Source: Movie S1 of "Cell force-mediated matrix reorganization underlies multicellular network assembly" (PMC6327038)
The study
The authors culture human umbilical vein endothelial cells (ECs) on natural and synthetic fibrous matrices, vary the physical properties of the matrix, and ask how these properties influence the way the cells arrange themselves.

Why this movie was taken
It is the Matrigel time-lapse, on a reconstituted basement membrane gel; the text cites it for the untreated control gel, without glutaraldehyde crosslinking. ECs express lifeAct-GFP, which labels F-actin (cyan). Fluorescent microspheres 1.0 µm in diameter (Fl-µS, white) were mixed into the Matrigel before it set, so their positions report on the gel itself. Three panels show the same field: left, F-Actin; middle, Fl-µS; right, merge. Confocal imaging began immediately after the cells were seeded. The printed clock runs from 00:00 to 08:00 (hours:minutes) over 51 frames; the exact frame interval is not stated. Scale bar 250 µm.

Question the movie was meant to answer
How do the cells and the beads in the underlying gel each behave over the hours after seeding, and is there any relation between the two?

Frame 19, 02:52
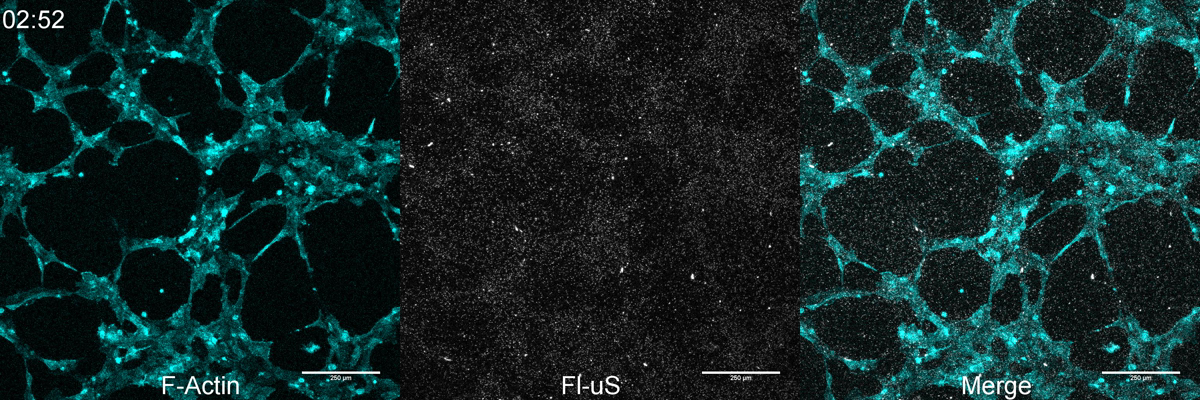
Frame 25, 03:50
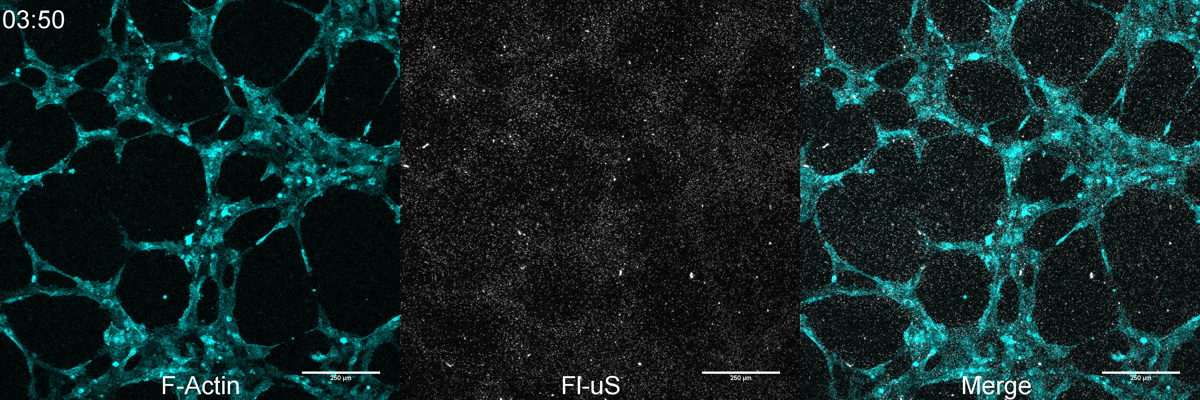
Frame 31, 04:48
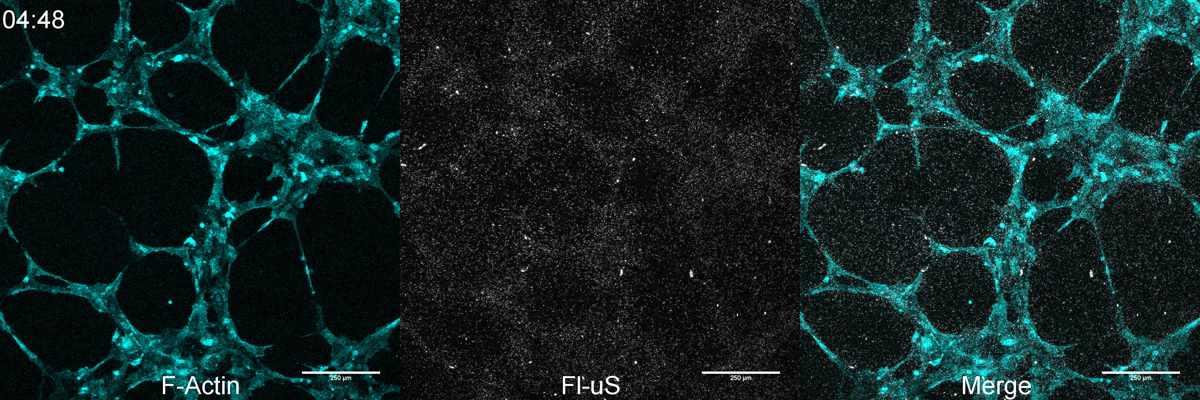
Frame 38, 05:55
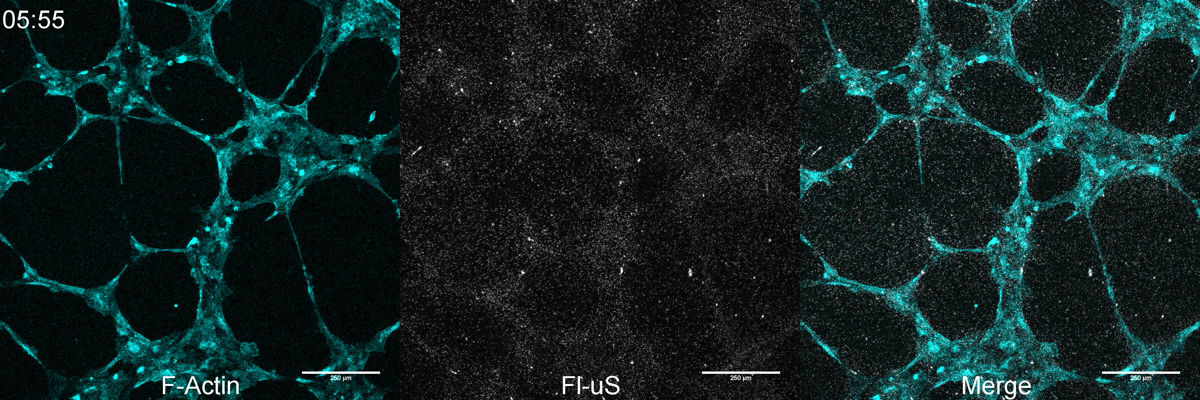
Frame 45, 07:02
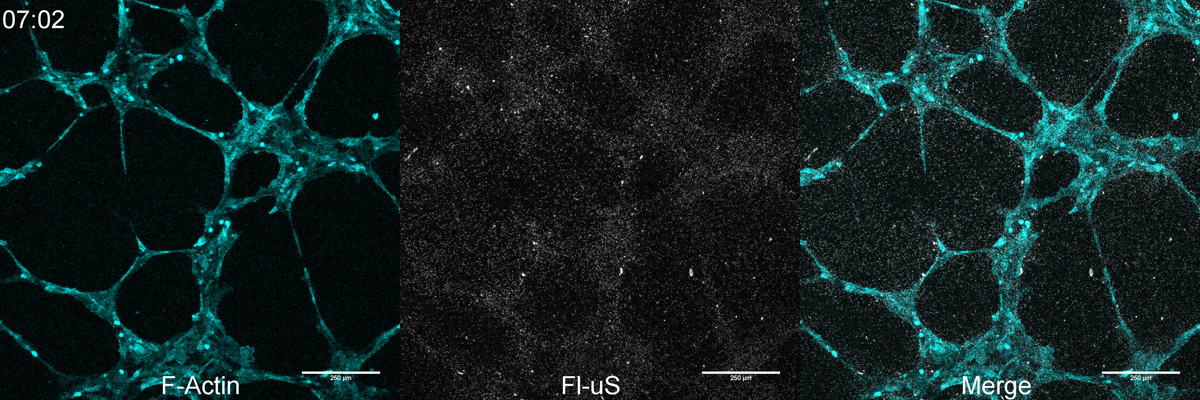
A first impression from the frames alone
A cord parts, yet the node at its end hardly recoils: a natural cutting experiment. Seen: at 04:57 the cord is continuous, at 05:07 there is an actin-free interval next to the bright cell on the cluster, and by 05:26 a thin straight thread spans it. The bead clump at the far node stays in almost the same place across the break, and the node keeps its shape. Established: cutting a tensed cell cable normally makes its ends spring apart within seconds to minutes. Inference: this cord may have carried little load when it parted, or the node is held mainly by its own adhesions to the gel. The notes credit tension passing between cells through junctions; this event suggests that at least some nodes balance their forces through the gel. With frames about 10 min apart, recoil followed by recovery could be missed.

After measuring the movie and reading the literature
When a cell cord parts, gel movement pauses
In one event, a cord of endothelial cells parted for two frames (about 20 minutes) and rejoined; gel beads at its far end hardly sprang back, but their steady drift paused and later resumed.

What is missing comes first. This is one break-and-rejoin event in one movie. Movies S2 and S3 could not test it, cutting a cord cannot be done here, and Fig S3, with hourly bead vectors, could not be opened.

The observation holds. A cord joining a Y-shaped cell node to the central cluster fades at frame 32, is parted at frames 33 and 34, and is bridged again at 35. The gap is 21, then 34 µm. Drift, splices and focus do not explain it. Recoil is small: under 1 µm for the bead clump and about 3 µm for the node cell.

The inference that the cord carried little load does not follow. The clump had been drifting at about 4 µm per frame; this fell to a quarter over frames 32-36 and returned to 93% over 36-40. All 5 of 5 tracked moving clumps at the node stall and resume, against 0 of 47 elsewhere at that start frame. Along the cord axis it is 4 of 5. Among 330 neighbour groups and start frames, the 12 strongest scores are all at this node.

Several measurements count against a simple story. The clumps belong to one or two cells, so they are not independent, and I chose the window knowing the break. At starts 33 and 34 some unrelated clumps also pass, when the whole field slows. One node clump was already slowing. Gel and cell on the cluster side showed no clear response, though the gel test resolves only whole pixels. A coarse test of the node haze shows a briefer pause than the clump tracks. Two other strands that parted did not rejoin and gave no replicate. A different spike joined the node around frames 37-38 and may have helped motion resume.

The account I favour, at about even odds, is gel that creeps irreversibly under a load partly carried by the cord: less load stops creep but returns little displacement. The source paper shows limited recovery after all cells are lysed, apparently in this network (Fig 1f), so weak recoil is expected even of a tense cord. PMC6834294, the nearest paper opened, already describes elastoplastic creep on Matrigel, with clusters that break and retract. What remains new is the pause and resumption around one rejoining cord. Tension, creep and causation are inferred; the node cell may instead have relaxed first.

Decisive test: laser-cut similar cords with second-scale bead imaging. Load-driven creep predicts an immediate stop with little rebound, and fuller rebound on crosslinked gel.

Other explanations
1. First reader's reading, that the cord carried little load or the node is held mainly by its gel adhesions (0.2). For: bead recoil under 1 µm; no cluster-side response. Against: node gel motion pauses, and weak recoil is uninformative on a gel that barely recovers after lysis. Both can hold: adhesions surely carry part of the load.

2. Reverse or common cause: the node cell relaxed, losing its grip on the cord and its pull on the beads (0.2). For: 9.6-min frames cannot order the two. Against: node cell area steady, but area is a poor measure of contractility. Not excluded.

3. Field-wide slowing, drift or timing glitch (0.05). Median speed falls from about 0.7 to 0.46 px/step at steps 35-36 and some unrelated clumps stall at starts 33-34, but node clumps stall earlier, more deeply and recover; global shift at most 0.25 px.

4. Resumption driven by the lower-left spike that joins the node at about frames 37-38: may contribute. The upper beads resumed moving rightward as well as down; the spike runs down-left.

5. Fast recoil and recovery between frames: cannot be seen.

6. An actin-poor tether across the gap: cannot be excluded; actin at frame 34 equals background.

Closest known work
Nearest, PMC6834294 (opened): Matrigel patterning. Same: long narrow clusters break and retract, cells and gel move together, motion described as elastoplastic creep under contractility, modelled with Maxwell elements. Left as new: one cord that rejoins, with gel motion at its node pausing and resuming; I did not find this in the passages read (not the whole paper).

PMC6327038, the source (opened): limited gel recovery after whole-network lysis; no local break found.

PMC10721650 (opened for keywords): gel plasticity alters endothelial contractility and junctions; no cord-break measurement in the passages seen.

PMC12074657 and PMC9216574: search results only. Seven searches gave no direct match; a limited search.

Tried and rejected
Drift, splices, focus jumps: none seen. Merge panel: same clump track but the same data, not independent.

Second strand (right of the trunk): dim from the start, visibly parts at frames 33-34, right end pulls back about 10 px over 33-35, does not rejoin; nearby bead motion ambiguous. Third strand (upper left): dim gap from at least frame 36, about 130 µm by frame 50; beads on the left stub keep moving away from the gap, no pause and resumption.

Automatic search for break-and-rejoin events: the detector does flag the known event, but gives 65 hits in S1 (40 printed, not reviewed by eye) and 1047 in S3. It was too unspecific to count events, so "no second event found" is not evidence of absence.

Cluster-side gel, correlation of the bead haze: no change in rightward motion across the break; the same method shows the node's rightward shift dropping from 1 to 0 px in the 32-34 window and returning to 1 in the next (34-36) window, earlier than the clump tracks suggest. Resolution is one pixel, so neither result is strong.

